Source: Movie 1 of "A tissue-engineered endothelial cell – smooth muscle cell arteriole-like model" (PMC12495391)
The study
The authors build a perfusable human arteriole model by seeding human brain vascular smooth muscle cells, then GFP-expressing human umbilical vein endothelial cells, into a channel about 150 µm wide in a collagen I gel. They test its structure, barrier and responses to flow, a cytokine, immune cells and platelets.

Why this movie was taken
It is one of eight movies of vessels under a sinusoidal flow (1 Hz, mean wall shear stress 20 dyne/cm²), with peak-to-peak amplitudes of 5 to 20 dyne/cm², in uncrosslinked or genipin-crosslinked gels. This one is probably an uncrosslinked gel at the lowest amplitude, 5 dyne/cm² (10 if it is Movie 2). Single phase contrast view of the vessel mid-plane, 10× objective, no fluorescent marker, recorded at 10 frames per second. The printed clock runs from 00:00 to 00:04, apparently seconds. The grid lines are an overlay; the small scale label is not clearly readable.

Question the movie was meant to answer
Does the inner diameter of the vessel change during pulsatile flow, and if so, by how much and with what timing?

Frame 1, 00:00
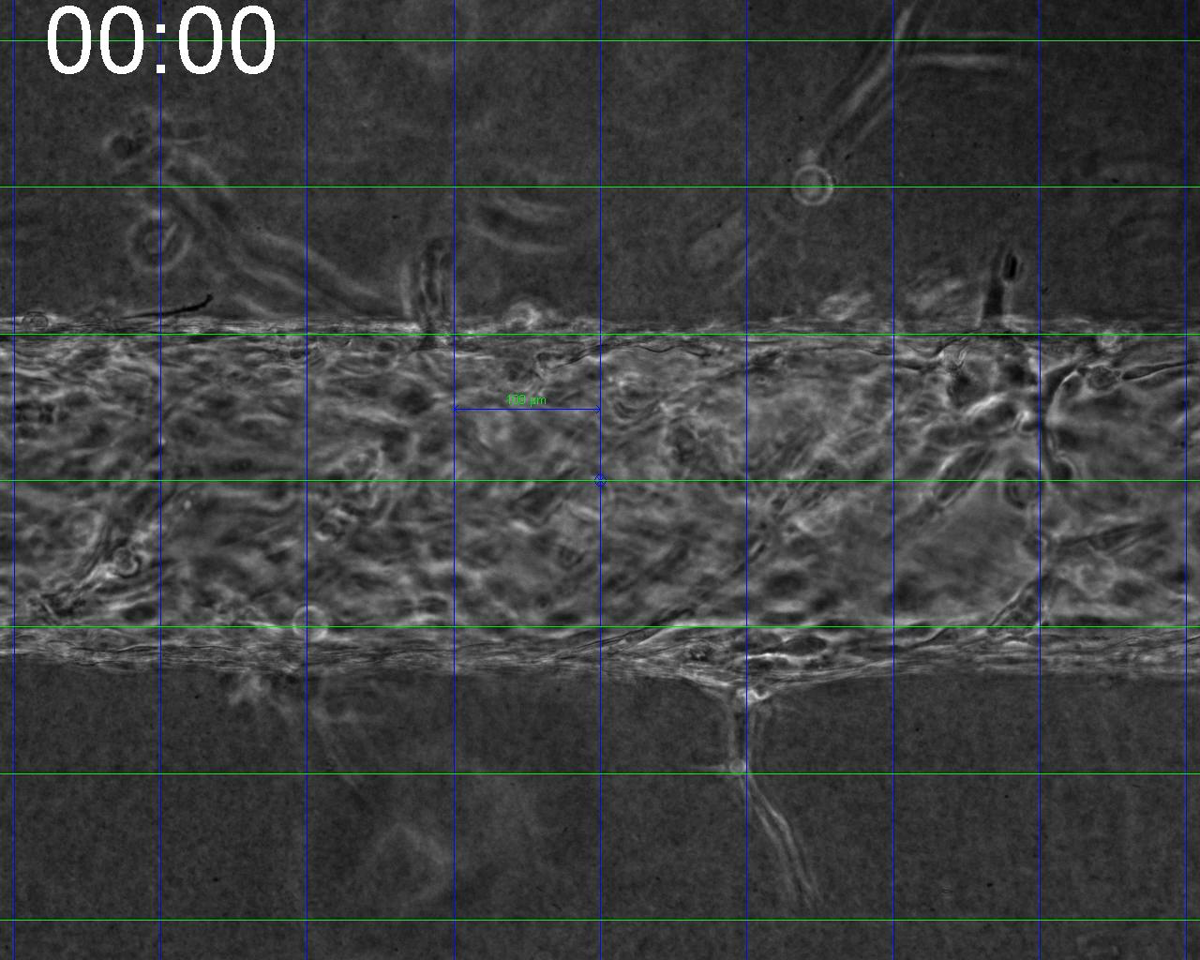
This is a living arteriole mimic, with a tube of human brain vascular smooth muscle cells lined by endothelium and supported by soft collagen I gel. The endothelium forms the barrier and senses shear. The smooth muscle bears load and can set tone, while the gel resists outward stretch.

Pumped flow at 1 Hz makes shear rise and fall, and the pressure that drives it should do the same. The experiment asks whether the wall yields with each pulse. Any widening at that rate would probably be passive elastic stretch, and the return passive recoil, because smooth muscle typically changes tone over seconds to minutes.

At this moment the vessel is open and continuous, with a fairly straight cell-covered wall on both sides. The lower wall is a band of stacked, elongated cells running along the axis, consistent with several layers, although phase contrast cannot separate endothelium from muscle. Across the lumen, cells on the out-of-focus near or far wall form a dense sheet, some lying obliquely or across the axis, probably smooth muscle.

Slender processes extend from the wall into the gel. The lower one has a tented base, suggesting that its cells are adherent and pulling. Their identity is unknown.

One frame cannot reveal the pulse phase or any diameter change, so this width is only a reference.

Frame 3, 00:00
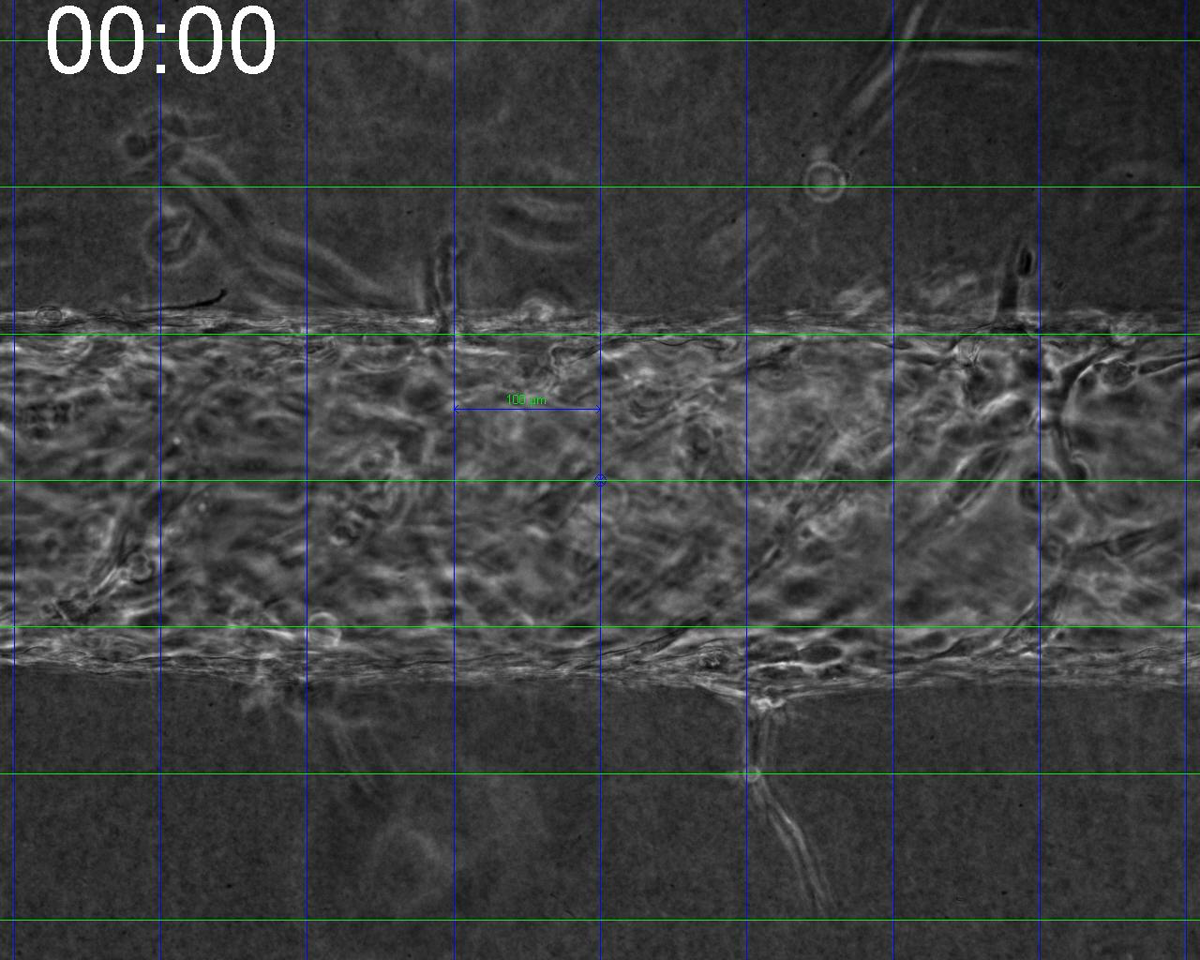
The vessel is distending. The two walls move apart over a fraction of a second, while the gel on each side moves outward with them, as expected when a rising pulse pushes on a soft, bonded wall. Taking the scale label as 100 µm, the outer width grows by roughly 12 µm, about 5%; the inner edge is too blurred for a firm value.

The widening is already under way at the intermediate moment and continues smoothly. This favours passive stretch over muscle relaxation, which is typically slower.

The cells, gel processes and a round body in the gel also shift together along the axis by about 8–10 µm. This could be axial load from the flow or movement of the whole gel, but a shared shift cannot explain walls moving in opposite directions. The processes stay attached, so the wall and matrix deform as one unit. One rise does not yet show a cycle.

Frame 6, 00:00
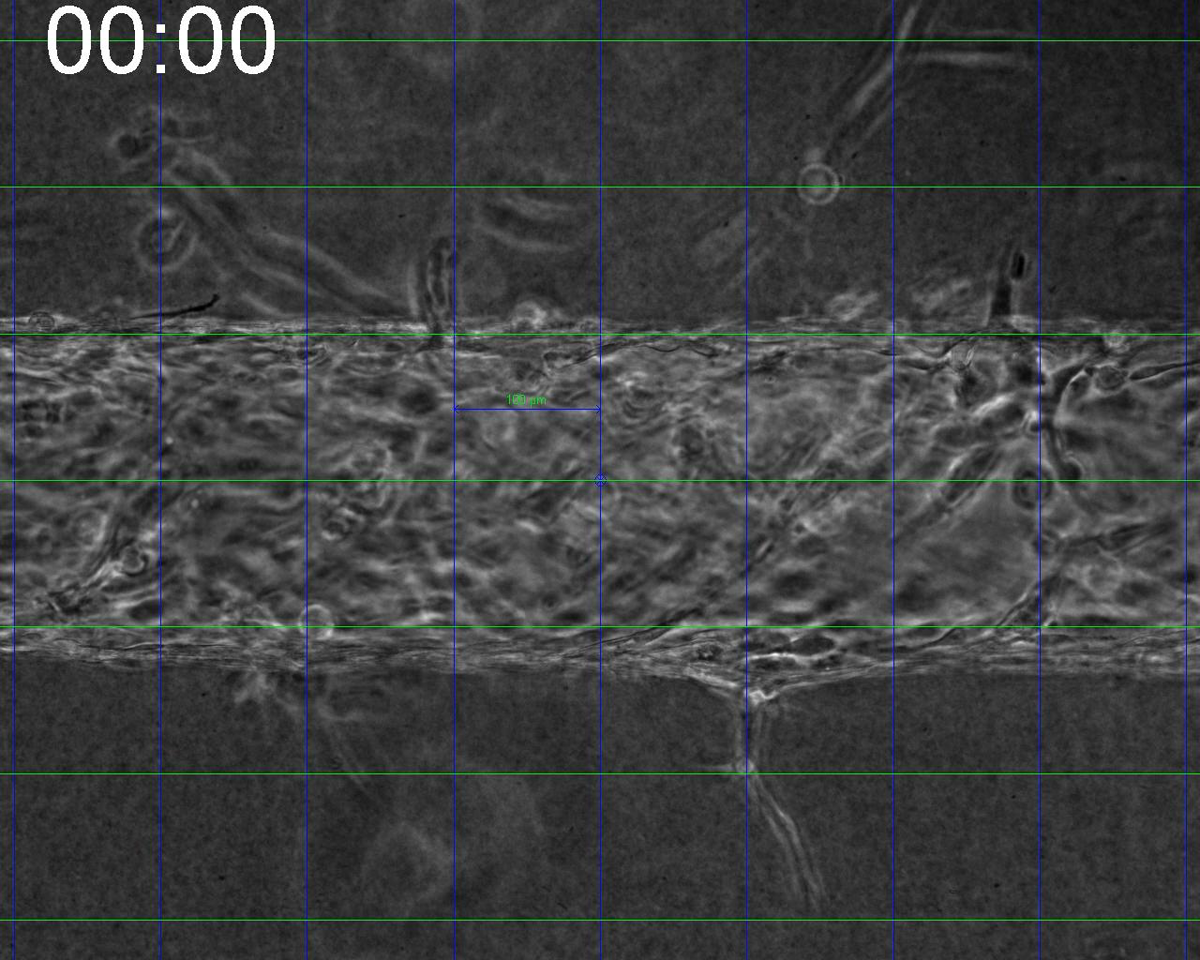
The vessel has reached its widest point and begun to recoil. The walls hold nearly still at first, then draw together quickly. On the same assumed scale, the outer width falls by roughly 13 µm (about 5%) in 0.2 s, as expected when pressure passes its peak and the stretched wall and collagen release stored elastic energy. Such a prompt reversal supports passive stretch and recoil; active smooth muscle contraction would probably be too slow, though the movie measures neither force nor calcium.

The gel follows the wall inward. The lower process rises with its tented base, while the round body in the opposite gel moves less, consistent with strain fading away from the vessel.

The wall cells and processes advance another 2–3 µm along the axis while the width barely changes, then reverse and end about 5 µm behind where they began this interval. Both motions follow the pulse, but the axial one seems to reach its peak slightly later. One reversal is visible, but not yet a repeated cycle.

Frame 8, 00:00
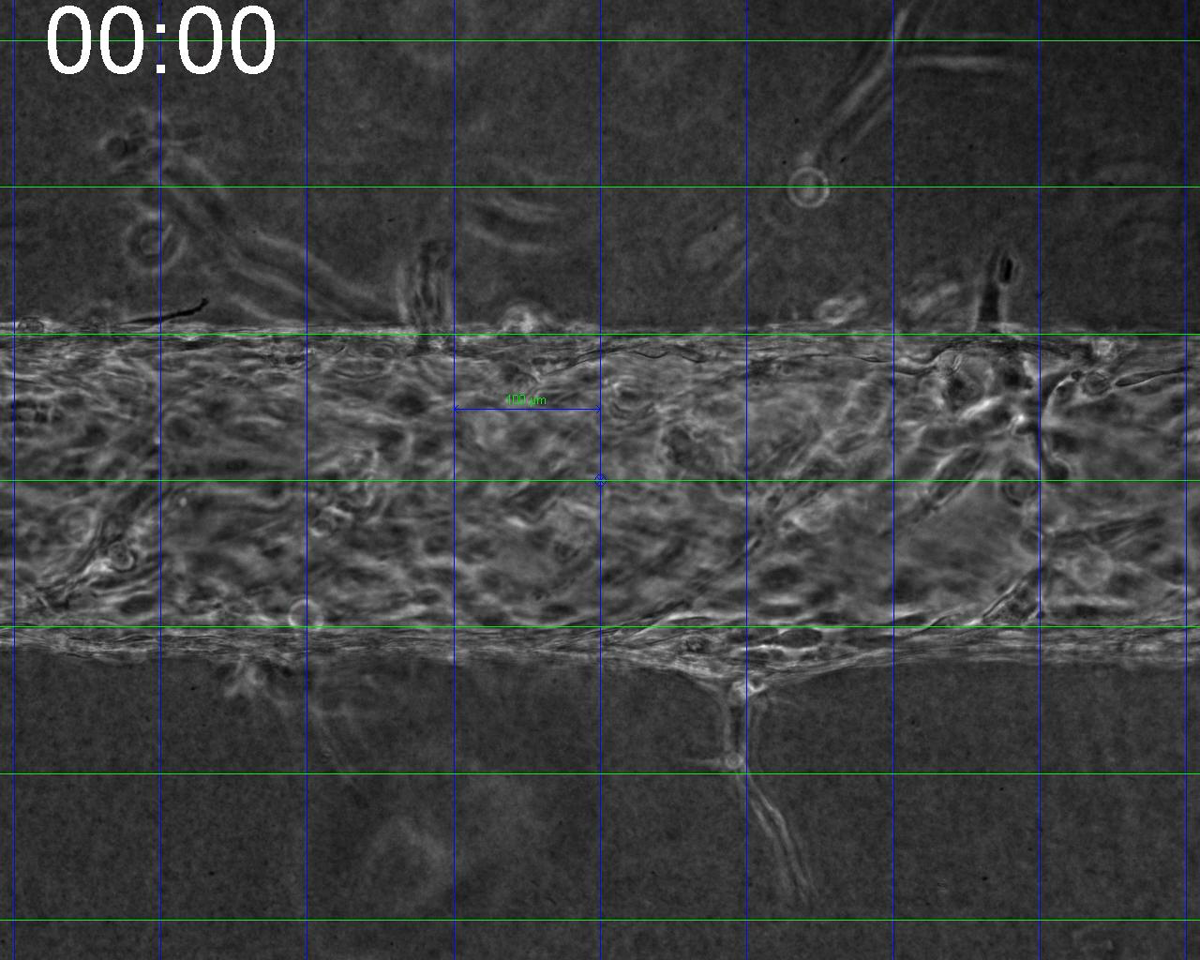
The vessel is still recoiling, now deeper into the falling phase of the pulse. As pressure presumably drops, the stretched wall and collagen return stored elastic energy. The lower wall moves inward more than the upper, and the outer width loses roughly another 10 µm (about 4%) in 0.2 s on the assumed scale. Together with the earlier loss, this makes the vessel narrower than in the opening frame, which therefore caught it already partly distended rather than at its resting width.

Wall cells, gel processes and the round body in the gel also slide back along the axis by about 7 µm, in two similar steps. The round body moves axially almost as far as the wall but much less radially, so axial motion reaches further into the gel, perhaps because the whole construct shifts. The tented process stays anchored, with no sign of cells detaching. The walls have not yet reversed, so the minimum and the full cycle remain unseen.

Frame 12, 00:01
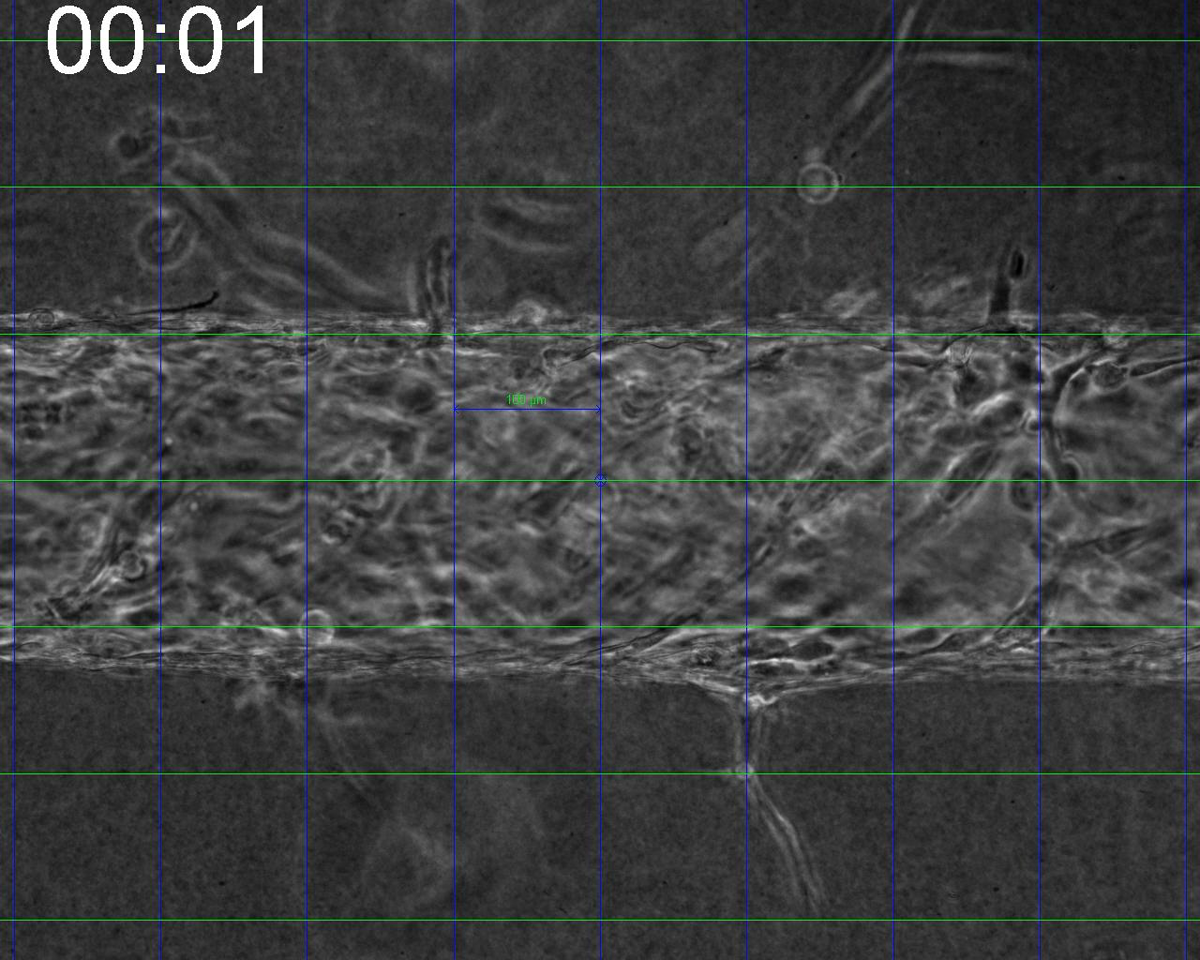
The vessel passes its narrowest point and distends again, so the pulse has probably gone through its pressure trough and is rising. The walls draw in only about 2 µm more, then part. On the assumed scale, the outer width gains roughly 19 µm (about 8%) from the trough, mostly through the lower wall, which suggests uneven support from the gel or some sideways shift of the construct. About half of that gain comes in the last 0.1 s, so the rise steepens as it goes.

The gel processes and round body follow outward and advance along the axis, the wall cells by about 9–10 µm from their own trough, as in the first rise. At this trough axial and radial motion turn within the same 0.1 s frame spacing.

A rise, peak, fall, trough and second rise have now been seen, with timing compatible with the 1 Hz drive. Such prompt, graded reversal strengthens passive elastic stretch over changing muscle tone. The tented process stays anchored, so wall and collagen still deform together.

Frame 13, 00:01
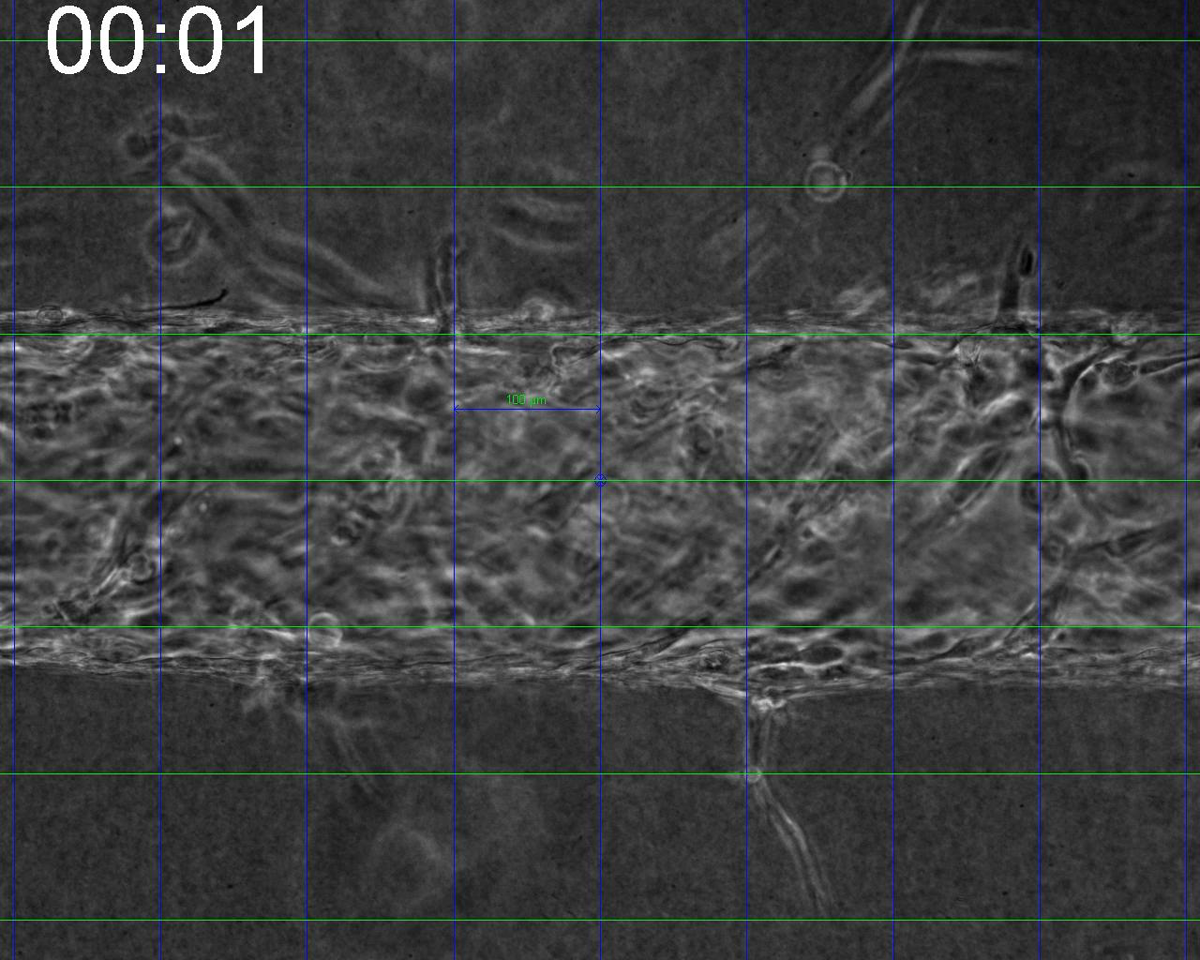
The vessel is still distending on the second pulse, now more gently, as expected if pressure is nearing its peak. Both walls move outward slightly, and the outer width gains roughly another 5–6 µm (about 2%) on the assumed scale. Added to the previous gain, the rise comes to about 25 µm (roughly 10%), matching the total lost during the fall. The stretched wall and collagen therefore seem to recover nearly all their shape, with no obvious lasting dilation over one cycle. That fits mainly elastic behaviour.

The wall cells, tented process and round body all advance about 5–6 µm along the axis. The round body again moves mostly along the axis and little outward, so the gel is probably carried along as a whole while radial strain fades with distance. The cells keep their arrangement, with no visible detachment. Reversal at the second peak is not yet visible.

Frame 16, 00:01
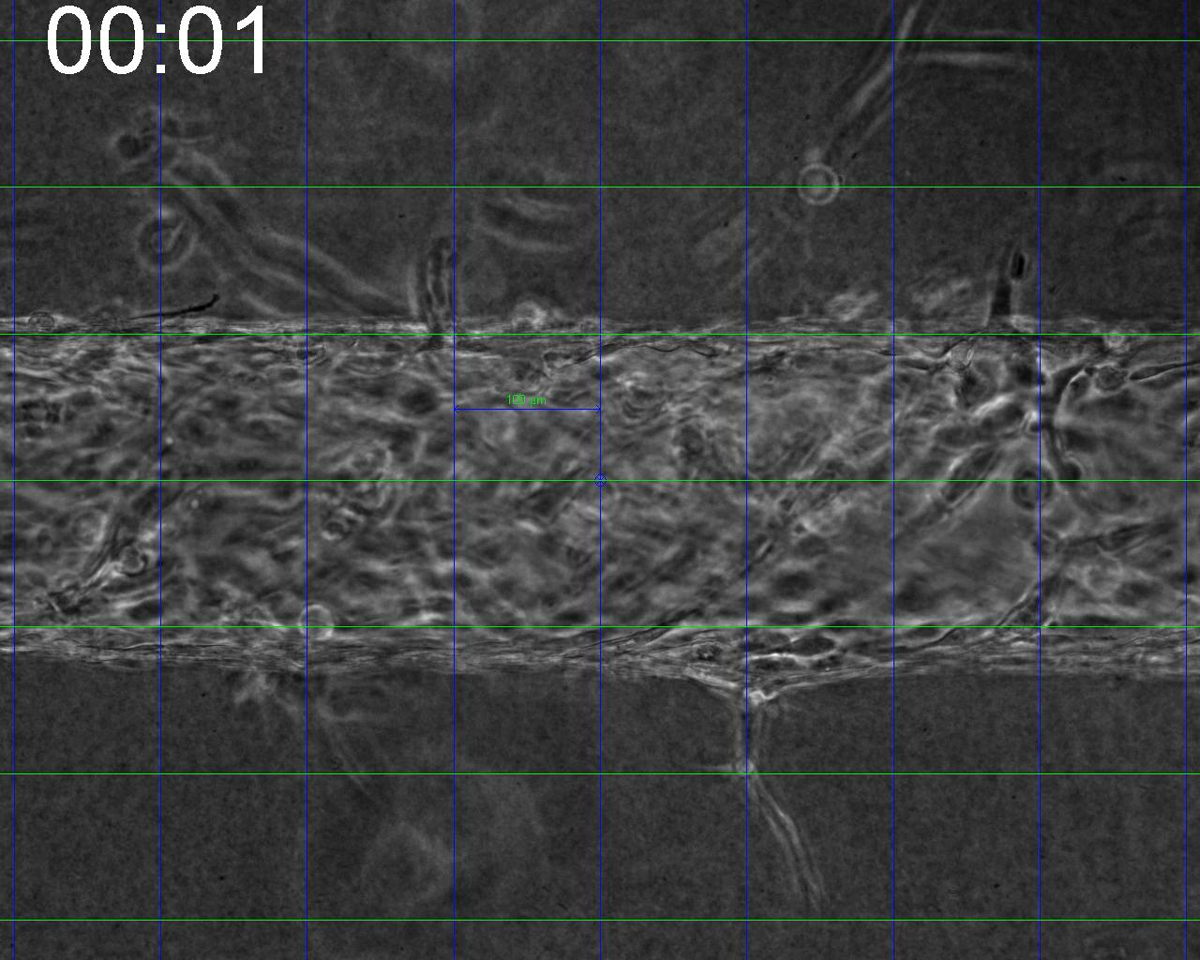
The vessel passes its second peak and begins to recoil, so the stretch-and-release cycle now repeats. Both walls hold almost still for about 0.1 s, then draw inward quickly, as expected when pressure passes its peak. The outer width falls by roughly 13 µm (about 5%) on the assumed scale, again mostly through the lower wall. The wall cells, tented process and round body advance slightly, then slide back along the axis, ending about 6 µm behind.

Size, asymmetry and axial reversal all resemble the first recoil, and the two peaks lie about a second apart, consistent with the 1 Hz drive. Muscle that was progressively relaxing or contracting would probably shift the vessel's width from pulse to pulse; no clear shift appears, although two peaks cannot exclude slow drift. Passive recoil of wall and collagen remains the best explanation. With no pressure trace shown, any viscoelastic lag behind the pump cannot be judged. The tented process remains attached.

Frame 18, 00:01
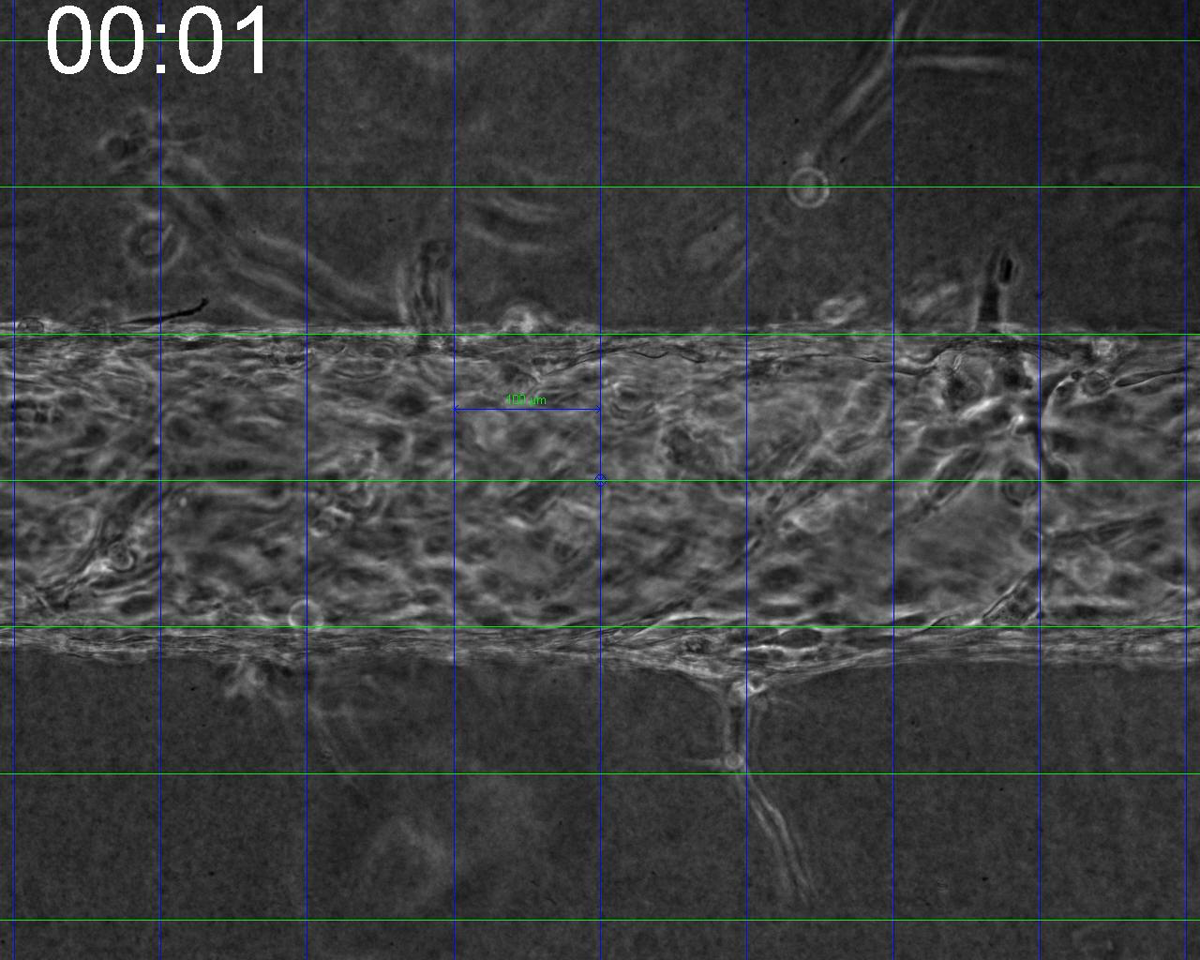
The vessel is in the later part of its second recoil, so the stretched wall and collagen are still giving back stored elastic energy as pressure presumably falls. The walls draw together by roughly another 10 µm (about 4%) in 0.2 s on the assumed scale, with the lower wall again moving more than the upper. Wall cells, gel processes and the round body slide back along the axis by about 7 µm, in two fairly even steps. The matching stage of the first recoil was much the same, which strengthens a repeatable passive response. The next trough is not yet visible.

This fall now totals roughly 9–10% of outer width. Cells bonded around the wall should feel a similar circumferential strain, yet they keep their arrangement and the tented process stays anchored. On this scale the vessel is about 240 µm wide, well above the nominal 150 µm channel. A stiffer vessel that barely moves, filmed under the same overlay and apparently genipin-crosslinked, is only about 165 µm wide, so a misread scale is unlikely. Mean pressure has probably held this soft gel distended, or the vessel remodelled wider.

